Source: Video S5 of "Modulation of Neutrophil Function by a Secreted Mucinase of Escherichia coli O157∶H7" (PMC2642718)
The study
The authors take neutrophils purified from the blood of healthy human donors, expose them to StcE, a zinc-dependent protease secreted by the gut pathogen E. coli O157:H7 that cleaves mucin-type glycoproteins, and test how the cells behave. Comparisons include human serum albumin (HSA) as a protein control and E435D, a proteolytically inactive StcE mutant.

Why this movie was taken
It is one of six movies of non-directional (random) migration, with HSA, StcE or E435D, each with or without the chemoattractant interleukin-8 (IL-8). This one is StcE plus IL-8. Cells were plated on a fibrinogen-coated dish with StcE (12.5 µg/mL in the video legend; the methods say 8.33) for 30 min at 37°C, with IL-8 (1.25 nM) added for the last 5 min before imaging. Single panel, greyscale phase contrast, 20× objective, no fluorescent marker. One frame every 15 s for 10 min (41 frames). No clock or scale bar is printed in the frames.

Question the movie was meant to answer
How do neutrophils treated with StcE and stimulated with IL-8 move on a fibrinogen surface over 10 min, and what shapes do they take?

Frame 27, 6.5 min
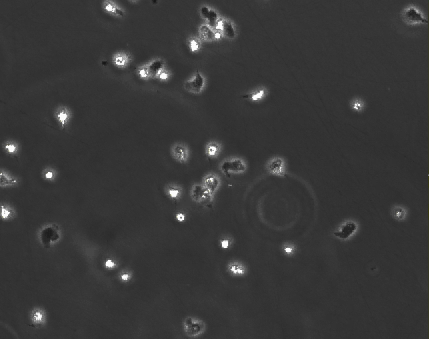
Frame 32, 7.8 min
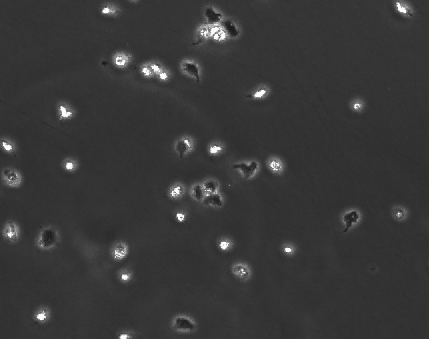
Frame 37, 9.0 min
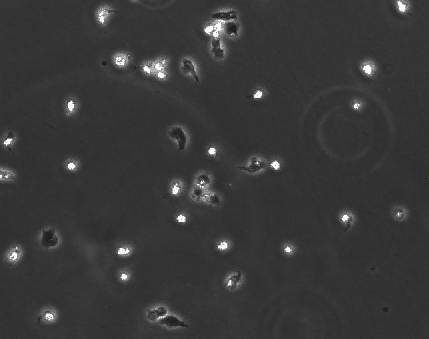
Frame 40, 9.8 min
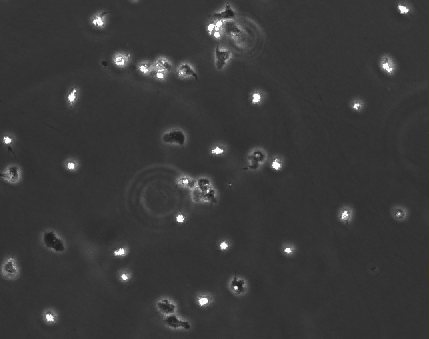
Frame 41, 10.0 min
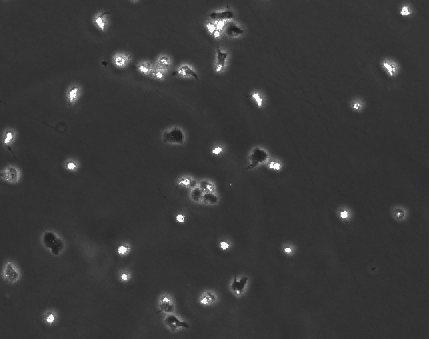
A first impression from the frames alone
Tail tip stays at one point for over 2.5 min while the body swings round it and reaches the chain. Seen: after the tail re-forms at about 7.2 min, its tip stays at nearly the same place through 10.0 min in the close-ups. The body advances, shortens and rotates, so the tail bends, and by 9.8-10.0 min the cell lies close to or against the chain. The notes record this cell's reversal but not its fixed anchor. It is a second and clearer case of rear retention than the central-cluster cell, and it begins with no neighbour blocking the front. Known: uropods on beta2-integrin ligands can release late. Inference: one durable rear attachment converts forward drive into pivoting, which would cut net displacement without stopping protrusion. E435D cells also trail processes, so proteolysis cannot be assumed.

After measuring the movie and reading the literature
Stuck tail holds while neutrophil swings around it
In one human neutrophil treated with the E. coli enzyme StcE and IL-8, the tip of the tail stays within about 4 µm of one spot for 2.5 minutes while the cell body extends, shortens and swings by about 40 degrees, an example of the failure to pull in the tail that the source paper already reports.

What the movie cannot test comes first: no adhesion marker, blockade or release of this tail is shown, so the cause of its turn is open. A count made to test generality went partly against it: of 17 tails chosen by eye in four movies, 2 combine a strictly fixed tip with a swing of at least 25 degrees.

For the named cell the first reader's description holds. The flat neutrophil right of the upper-left chain reverses at about 6.75-7.25 min; its former lower front is drawn into a narrow process, which then stays put. From 7.5 to 9.0 min the tip shows no trend, makes one forward step of 2-4 px, and stays there to the end. Stationary features show no drift. At about 1 µm per pixel, estimated from Figure 6A, the tip shifts about 4 µm while the front travels about 17 µm; the cell stretches to 34 px, shortens to 24 and swings by about 40 degrees. By 9.75 min its halo merges with the chain's, but contact is unresolved and the chain cell was spreading toward it.

This cell is the best of 6 measured tails in its movie. At least three others creep 7-12 px, as far as their cell bodies move. One StcE tail without IL-8 is strictly fixed, but its cell swings over 56 degrees and returns, with no net turn. E435D gives 0 of 3 (with IL-8) and 0 of 2 (without) under the strict rule, though one E435D+IL-8 tail passes if incomplete tracking is allowed. In the two albumin fields none of 8 detector hits is a tail. These are single fields, unblinded, and give no rates.

The best explanation is a uropod that does not release from fibrinogen while the front keeps working. That is the source paper's conclusion: treated cells "seemed unable to retract their rearward edge", and Figure 6 is titled accordingly. Anchored, elongating tails are also described after myosin light-chain kinase inhibition, and related retraction failures in H. pylori-infected neutrophils and without CD31.

What is left over is the swing of one cell. That a held tail redirects forward drive into turning is inference. The turn came in two bouts with a wobble, as ordinary re-steering could give, and the second bout was toward a neighbour. Mac-1, a single attachment point and proteolysis are untested. A fair test would compare turning while tails are held and after release, in many isolated cells, blind, in all six conditions.

Verdict: a real, clear example of a phenotype the paper already names. Low interest.

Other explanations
1. Ordinary front re-steering with a passively held tail (no causal pivot): about 55% for the cause of the turn; it does not conflict with a stuck tail. For: two bouts with a backward wobble; the other strictly fixed tail, StcE (84,160), swings over 56 deg but returns (net -5 deg), so a held tip does not give a consistent turn. Against: nothing decisive.
2. Pull or guidance by the neighbouring chain: about 15%. For: the swing ends toward it and its nearest cell spreads this way from f36. Against: the first bout (f31-f32) comes while the gap is at background level.
3. Slow creeping rear (the first reader's refuter): about 10% as the account of this whole interval. Against: no tip trend f31-f37. For: one slip, and creeping is what several other tails do.
4. Artefact (drift, focus, repeated frames, re-forming edge): under 3%.
5. Tail caught on debris or a scratch: about 5%; no object is visible there at this resolution.

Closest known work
PMC2642718 (source, opened): nearest; same cells, treatment and movie, states failed rear retraction with normal protrusion. Left over: only the timed tip position and the swing of one cell.
PMC3808352 (opened, passages): filamin-A-null mouse neutrophils protrude but retract the uropod poorly; its discussion says of MLCK-inhibited neutrophils that "a thin region of non-retractable membrane at the uropod remains tightly anchored to the substratum" and often elongates as the front extends. Same geometry, different cause; no pivot in the passages read.
PMC9630475 (opened, passages): H. pylori-infected human neutrophils elongate from a uropod retraction defect, including toward IL-8; myosin-linked, adhesion unchanged.
PMC10431918 (opened, passages): Pecam1-null neutrophil uropods fail to detach; antagonising integrin-matrix binding rescues the defect in vivo. Supports the integrin idea by analogy only.
PMC4848558 (opened, passages): Rho and tail retraction in monocytes and macrophages; no pivot about a fixed tail in the passages read.
PMC13694715 (abstract opening only): GPR84 in uropod de-adhesion.

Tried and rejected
A plain intensity threshold lost the tip inside the halo (no value at f30, f38, f39); replaced by a black top-hat ridge with a threshold sweep. The first persistence detector missed the target, so its zeros in HSA were not used. The second finds the target but fires on spread cells, debris and edges; interior hits 36 StcE+IL-8, 50 StcE, 26 E435D, 29 E435D+IL-8, 4 and 4 HSA are a coarse contrast only. Its automatic pivot subset was discarded: it lists the target at 221 deg against about 40 measured, and calls HSA non-tails pivots. My first draft called tails at (247,95), (348,224) and others fixed from the gallery; measuring them showed creep or incomplete tracking, so that is withdrawn. In a check the target's body shift (26.7 px) and swing (net 49 deg) are inflated by merging with a neighbour (mask area up to 1205), so a check values are kept. The cell was not matched to a track in Fig 6A.

